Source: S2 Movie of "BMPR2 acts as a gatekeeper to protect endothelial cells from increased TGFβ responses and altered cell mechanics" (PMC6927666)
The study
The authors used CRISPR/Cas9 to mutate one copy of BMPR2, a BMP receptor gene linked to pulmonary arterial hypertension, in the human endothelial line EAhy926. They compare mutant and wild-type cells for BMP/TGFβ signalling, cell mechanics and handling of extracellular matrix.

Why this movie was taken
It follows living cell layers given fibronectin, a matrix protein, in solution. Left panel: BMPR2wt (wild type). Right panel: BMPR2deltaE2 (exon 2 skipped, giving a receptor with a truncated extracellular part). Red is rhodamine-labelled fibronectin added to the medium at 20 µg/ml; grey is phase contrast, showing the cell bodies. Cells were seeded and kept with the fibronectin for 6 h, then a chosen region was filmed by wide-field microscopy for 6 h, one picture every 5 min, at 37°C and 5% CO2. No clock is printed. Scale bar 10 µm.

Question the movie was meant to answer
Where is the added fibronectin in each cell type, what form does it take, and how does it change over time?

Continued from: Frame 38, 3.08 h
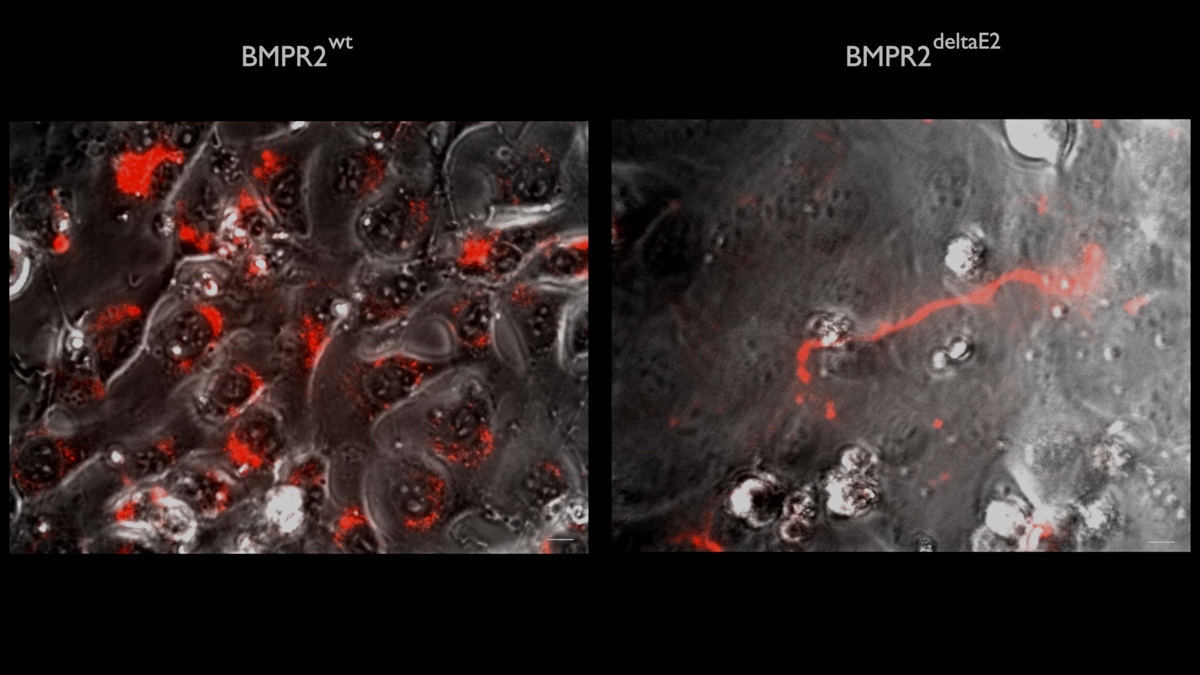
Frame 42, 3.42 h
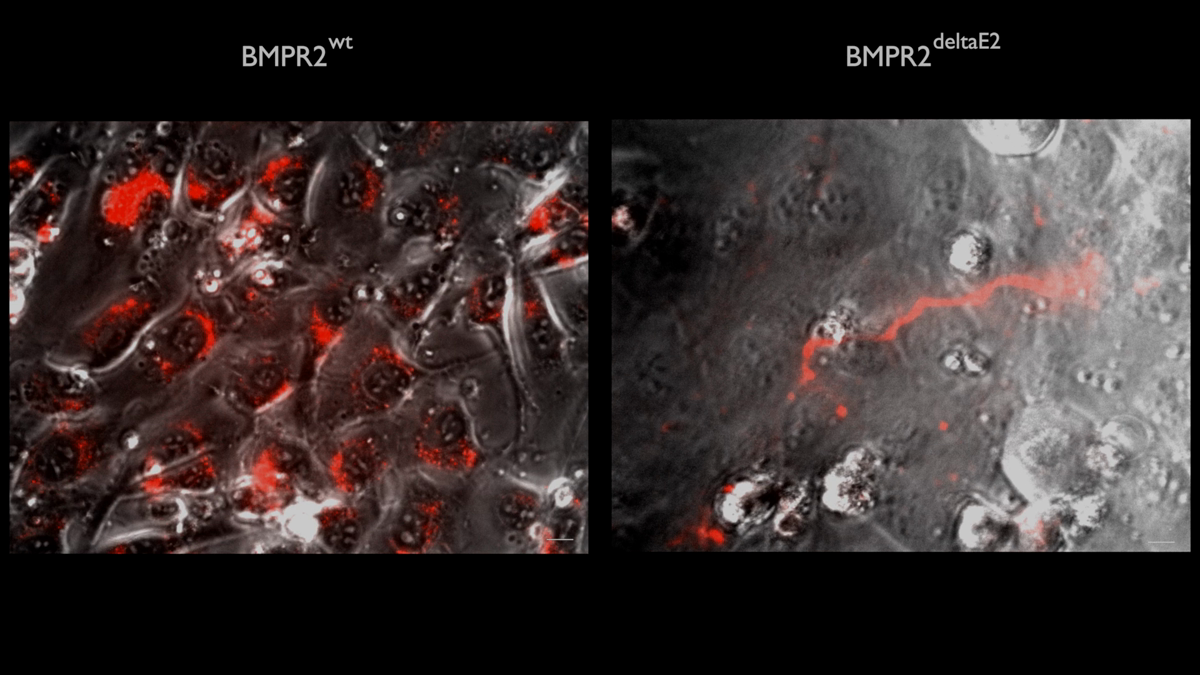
The wild-type cells stay contractile, and their fibronectin follows the nucleus and cell edge. One compact nuclear cap stretches by 3.25 h into a long crescent along its nucleus, as a packed vesicle pool would when the cell elongates. A neighbour's grains collect into a short band along its phase-bright edge; they are probably crowded vesicles, but a small surface deposit cannot be excluded. On the far side of the layer, curved cell borders draw out into long, straight ridges without label, suggesting tension without fibril assembly. Both members of the low pair now flatten: the label-carrying one is spread with grains on either side of a nucleus by 3.42 h, and its partner thins from a bright ring at 3.25 h to a low-rimmed cell at 3.33 h. This supports mitosis, and with the halo gone the partner still shows little label. The granular body near the top stays fragmented and does not respread, so damage or death is now more likely.

The BMPR2deltaE2 cable stays continuous, but its arm buckles into a step beside the bend, with a thin stretch between, while the hooked end blurs into a fan. Uneven cell traction or local slack could cause the kink; defocus may exaggerate the fan. The cable does not clearly lengthen.

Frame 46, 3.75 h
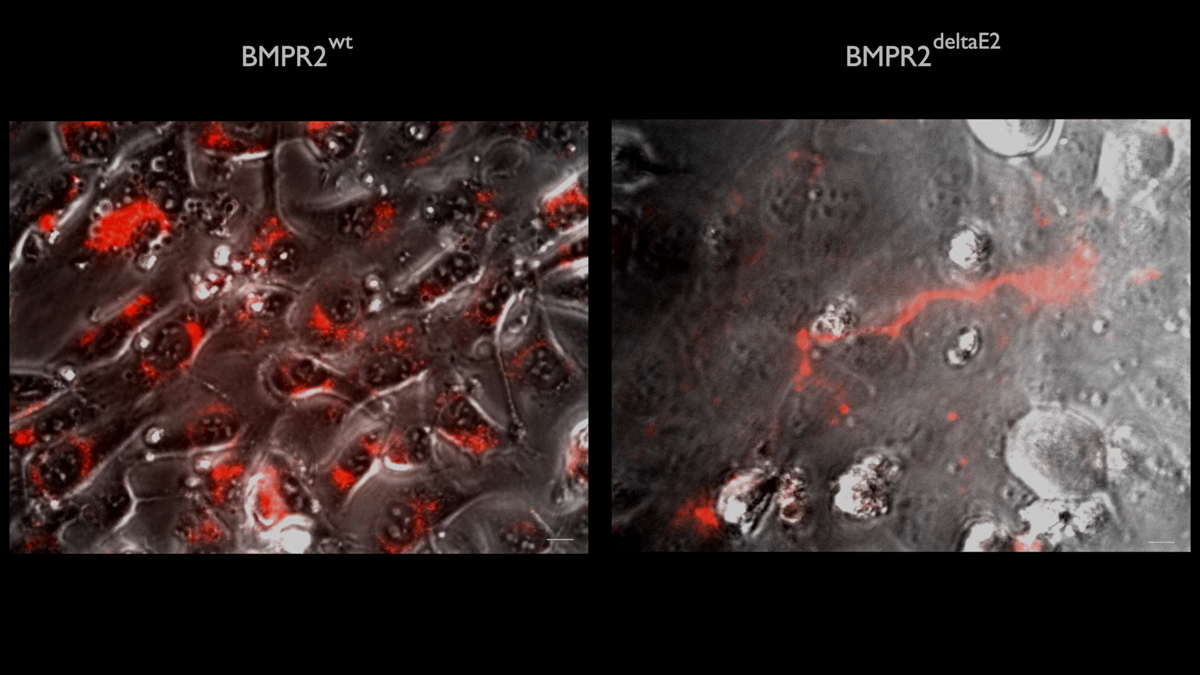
The wild-type cells keep reshaping while their fibronectin stays beside the nuclei. One long nuclear crescent shortens by 3.75 h into a dense cap at one end of its nucleus, and a neighbour's grains draw into a narrower band. This reversible packing again favours mobile vesicles. Near the top, a cell draws back its lower edge, probably by contraction, carrying label with it and leaving a space without fibrils. Low in the layer, both daughters of the recent division remain flat, the labelled one keeping its clusters by its nucleus. Beside them, a different, heavily loaded cell gains a bright rim around its large label mass by 3.75 h, where a neighbour and a persistent rounded body press against it; overlap or contraction could raise that rim.

The BMPR2deltaE2 cable smooths its step and stays continuous, still with a fan at its far end. Faint label now bridges the short arm and a small deposit near its end, a gap of nearly 20 µm, as a thin strand that becomes grainier by 3.75 h. Cells may be drawing fibronectin out of the bundle or joining separate deposits; a pre-existing strand coming into focus is also possible, so new assembly is not proven.

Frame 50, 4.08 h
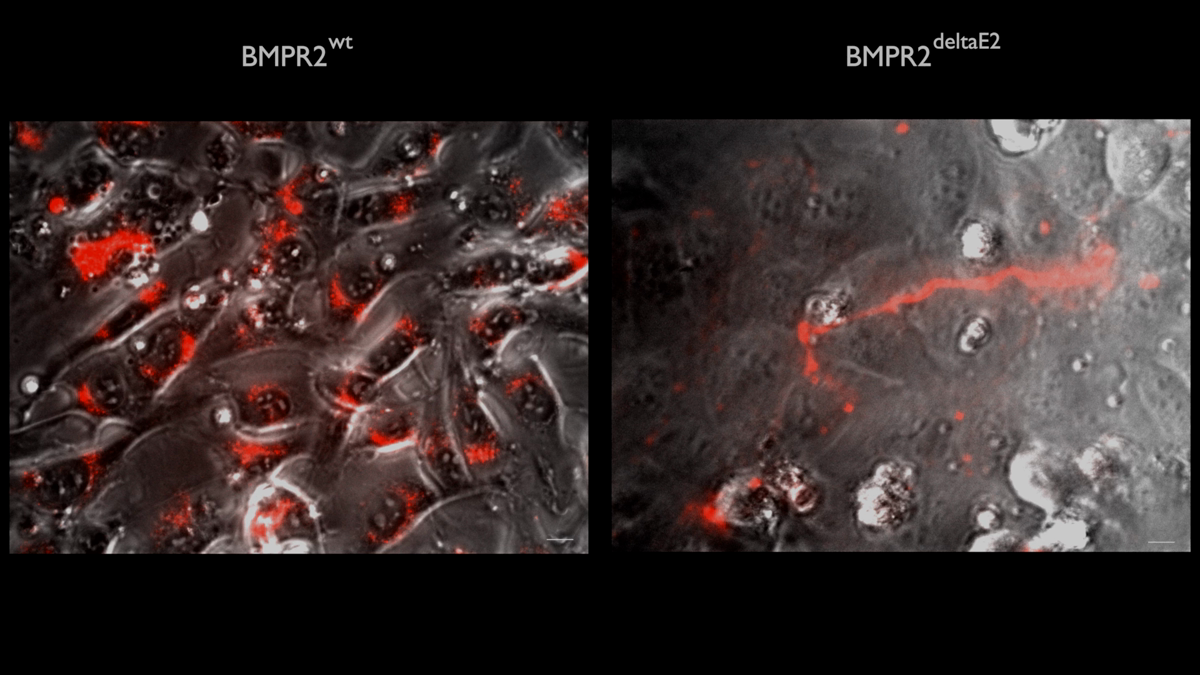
The wild-type cells keep sliding and spreading, and their fibronectin moves with them. A dense mass enters at the top at about 3.92 h and travels into the layer, reaching the granular cell by 4.08 h. A migrating cell probably carries it, though a surface aggregate being dragged would look similar. Centrally, one cell advances a broad, arched, label-free edge while its grains stay around the nucleus; elsewhere a nuclear crescent keeps its compact form. The rounded body pressed against the heavily loaded cell low in the layer slides partly out of view by about 3.92 h, so its glare is displaced rather than lost by flattening, while the loaded cell keeps its bright rim. No fibril forms.

The BMPR2deltaE2 cable loses its kink, and its fan condenses into a narrower band by 4.08 h, probably through renewed traction plus better focus. The link to the small deposit near the short arm remains a row of grains, neither thickening into a strand nor disappearing. A large, smooth rounded cell collapses into irregular bright lobes by 3.92 h, perhaps a swollen cell dying, with no obvious fibronectin release.

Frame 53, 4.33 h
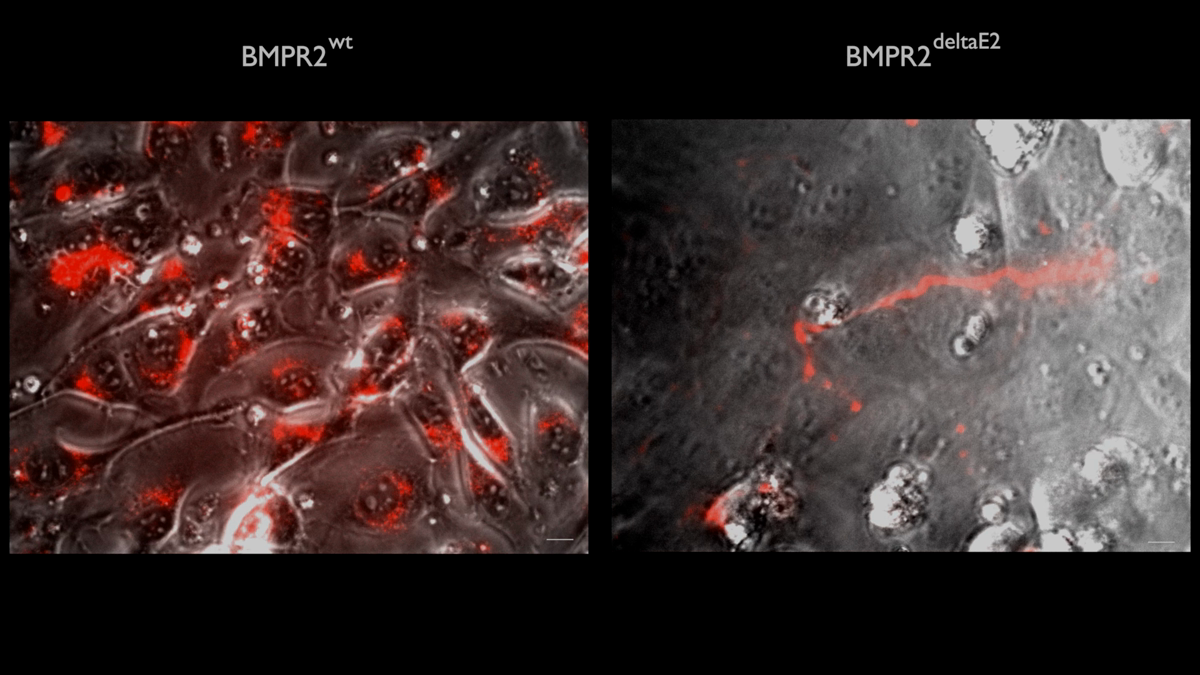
The wild-type cells pull free of one another and are quickly replaced at the gaps, still without leaving fibronectin behind. The central cell with label banded along its lower edge loses that bright border by 4.17 h and slides sideways; by 4.33 h its grains sit at one nuclear end, packed against a ridged neighbour. A broad, label-free sheet spreads where it had been, probably a neighbour's lamella. The banded label leaving with its cell favours vesicles over the surface deposit considered earlier. Beside it, an elongated cell shortens and raises a bright, irregular border, suggesting contraction or blebbing, and one crescent nearby condenses into a clump. The background haze of label rises and falls between frames, so it does not show new uptake.

The BMPR2deltaE2 cable keeps its bend and course, while its far end loosens again into a grainy fan. A straight, unlabelled ridge appears between a rounded cell and the cable, possibly a cell edge under tension, yet the cable barely deforms there. Only grains bridge the nearby spot.

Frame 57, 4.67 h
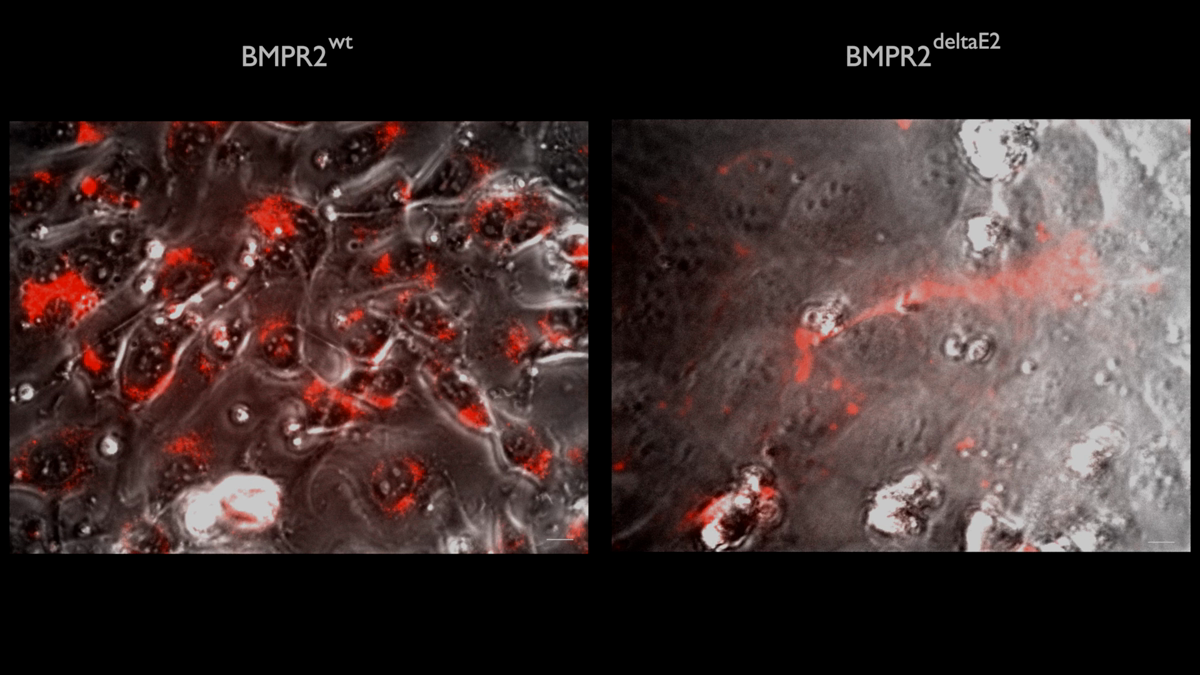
The wild-type cells release tension abruptly, and their fibronectin stays with them. Low in the layer, the heavily loaded cell with the bright rim pulls in its tapered extension between 4.58 and 4.67 h and becomes a compact, glaring body with label still inside, beside a second, rounded body. Its long, straight ridge vanishes at the same step, as if an adhesion gave way; rounding, detachment or death all remain possible. A long, beaded border between two flat cells is likewise lost between 4.50 and 4.58 h, leaving no labelled strand. Nearby, grains along one side of a nucleus slide round to its lower end, while a compact clump loosens around another nucleus, again like mobile vesicles.

The BMPR2deltaE2 cable keeps its bend and course, but its far end broadens into a wide, grainy fan, mostly by 4.67 h. Slackening or cell spreading could splay the bundle, but its whole length also blurs, so defocus probably contributes. A faint, curved strand above the cable becomes clearer, possibly just entering focus. The straight unlabelled ridge fades without the cable recoiling, so it probably bore little of its tension.

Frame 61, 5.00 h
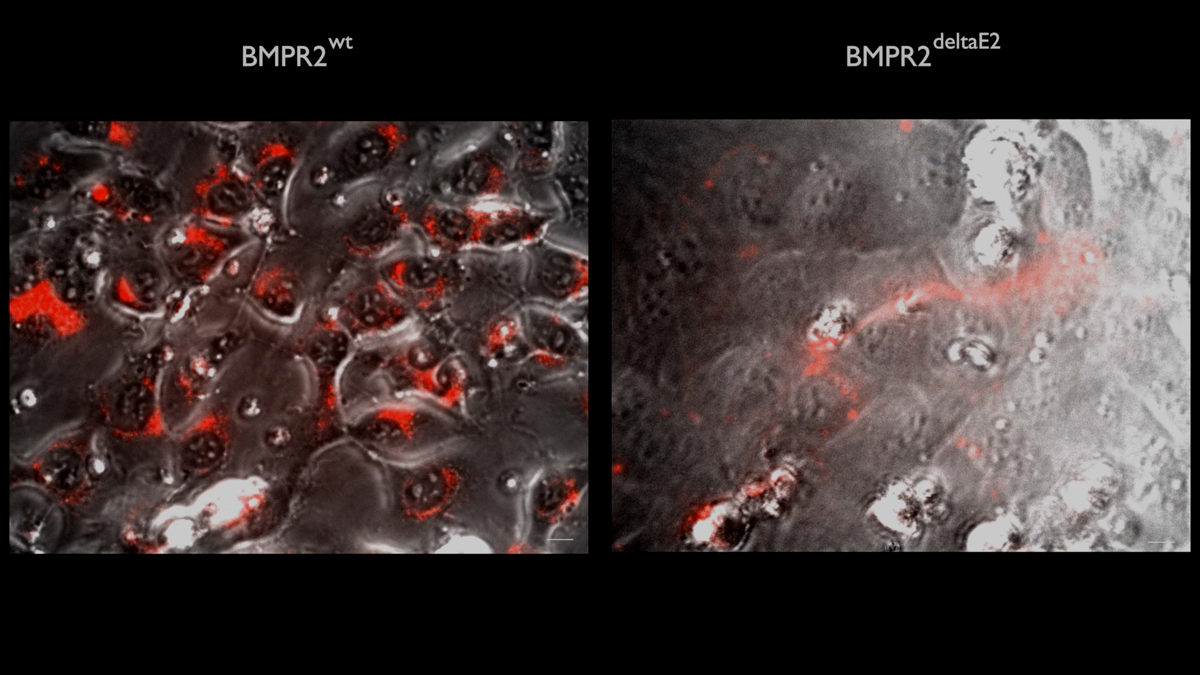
The wild-type cells separate from one another and take their fibronectin with them. The dense mass near the top opens by 4.75 h into an arc of grains around a nucleus, then divides between two cells that have parted by 5.00 h, each with its own nuclear cap. This makes the dragged surface aggregate considered earlier unlikely; crowded vesicles in two overlapping cells fit better. A compact clump nearby flattens into a wedge against its nucleus as that cell's straight border becomes a curved rim. Other straight ridges also give way to arched, label-free edges, probably as tension redistributes and lamellae spread. The glaring cell low in the layer elongates again from 4.75 h, so its collapse was reversible contraction rather than complete detachment. No fibril appears.

The BMPR2deltaE2 cable keeps its course and fan, but its short arm loosens by 5.00 h into grains reaching toward the nearby spot. Cells may be fraying it, although the general loss of sharpness means neither new assembly nor matrix loss is shown.

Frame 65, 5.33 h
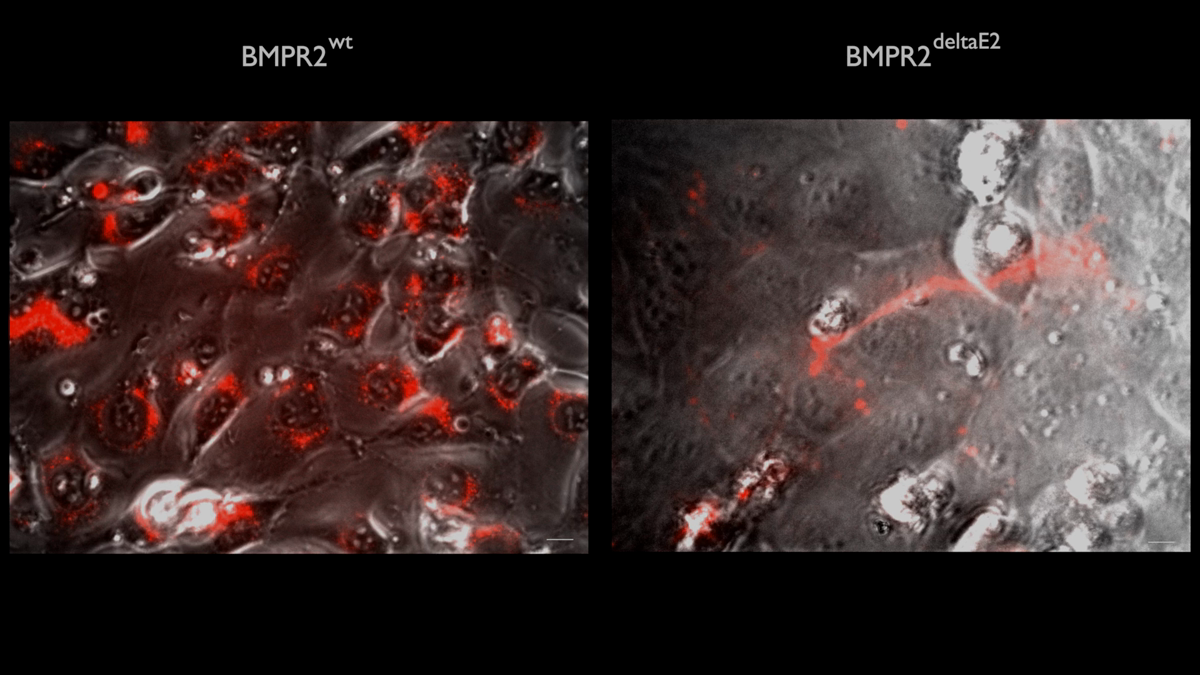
The wild-type cells contract and exchange territory, and their fibronectin stays with each nucleus. One cell with a nuclear cap pulls its lower edge upward from 5.08 h and narrows into a lens by 5.33 h, its cap intact. A thin, label-free sheet occupies the space it leaves; small ruffles moving there suggest active lamellae. Its upper neighbour draws in beside it and raises a tight bright loop from 5.17 h, probably through contraction. Elsewhere, a long arched border disappears between 5.25 and 5.33 h, and the nearby clump becomes grains around a nucleus, again like mobile vesicles. No fibril remains where cells withdraw.

The BMPR2deltaE2 cable sharpens along its existing course, and its short arm looks compact again, so the loosening at 5.00 h was probably partly defocus. From 5.17 h a rounded body beside it develops a flared, unlabelled rim that crosses the cable, perhaps a spreading edge or an engulfing neighbour. The cable kinks only slightly there, and no clear lengthening follows.

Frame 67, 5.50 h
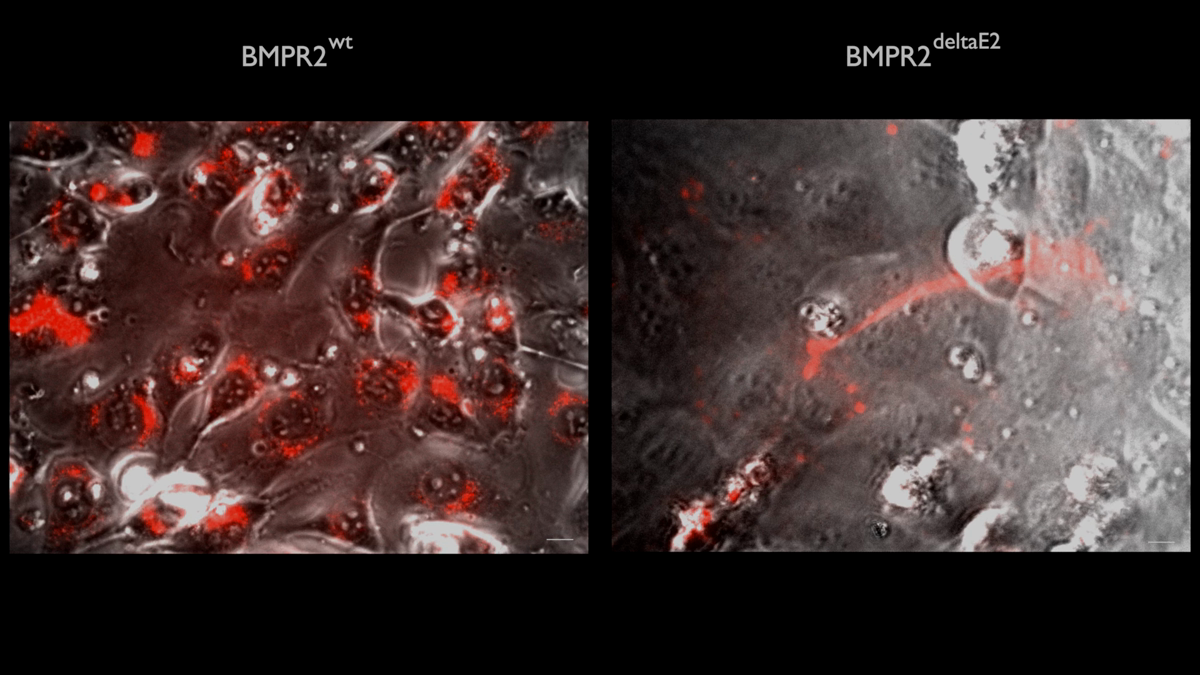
The wild-type cells pull apart sharply, opening a smooth, label-free area between them without drawing out fibronectin. Two touching cells near the top separate by 5.42 h, each keeping its grains beside its nucleus. Below them a rounded, phase-bright border appears within one frame, then straightens into taut edges by 5.50 h. This could be a gap held open by tension in the surrounding cells or a thin lamella with a raised rim; phase contrast cannot decide. The lens-shaped cell at its lower side keeps its label at one end. Nearby, a cell with a dense cap tilts and lengthens, then contracts into a narrow body with a bright, irregular border by 5.50 h; its cap loosens into grains around the nucleus, again as mobile vesicles would.

The BMPR2deltaE2 cable keeps its course and its slight kink smooths out. The flared rim draws in around the rounded body, so spreading along the cable did not continue; an enclosing neighbour remains possible. Only separate grains reach toward the nearby spot.

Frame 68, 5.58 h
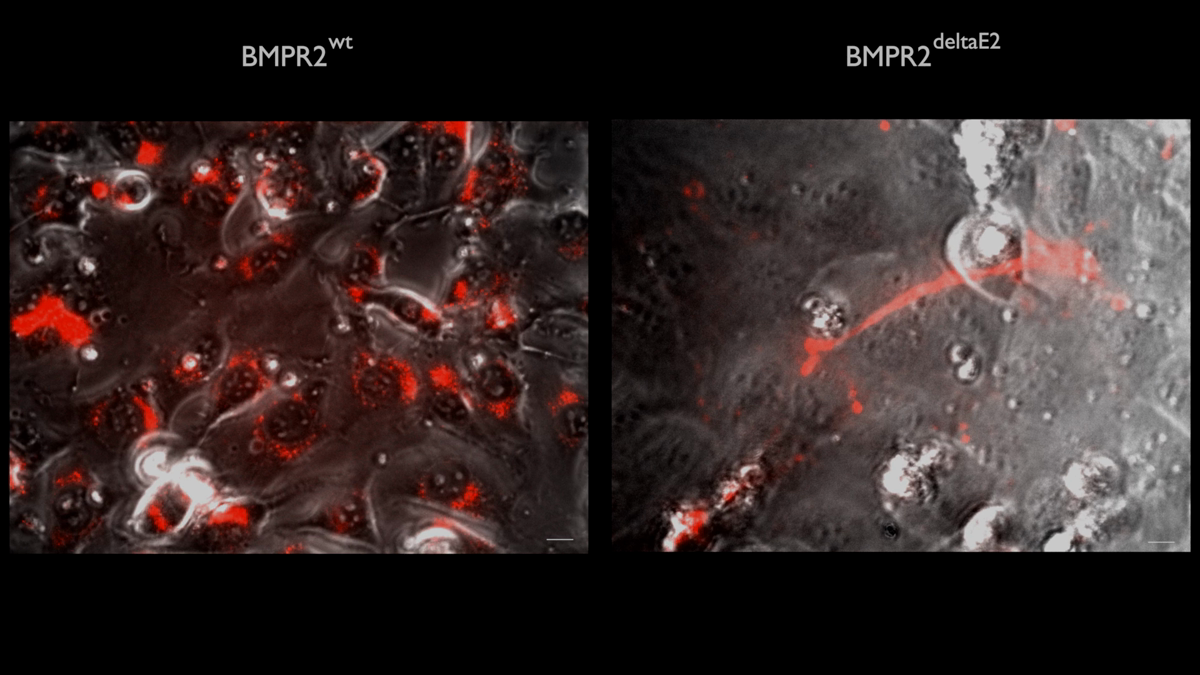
The wild-type cells around the smooth, label-free area pull on one another, and their borders rearrange within one frame. Part of the area's taut side border gives way to ragged remnants, while its upper border thins into a strand that now meets the neighbouring cell's edge. This probably reflects retraction under tension, and the strand carries no fibronectin fibril. The lens-shaped cell stretches into a spindle, keeping its dense label at one end of the nucleus; the clump at its other tip probably belongs to the adjoining cell. Above, the recently contracted cell loses much of its bright border as its grains spread, so that contraction was brief. Farther along, the cell that already wore a bright loop closes it into a nearly complete phase-bright ring, and the low glaring cell draws up into tighter lobes.

The BMPR2deltaE2 cable keeps its course, with a somewhat tighter fan. The rounded body's rim still flares across it without visible deformation, so the withdrawal noted at 5.50 h was at most partial.

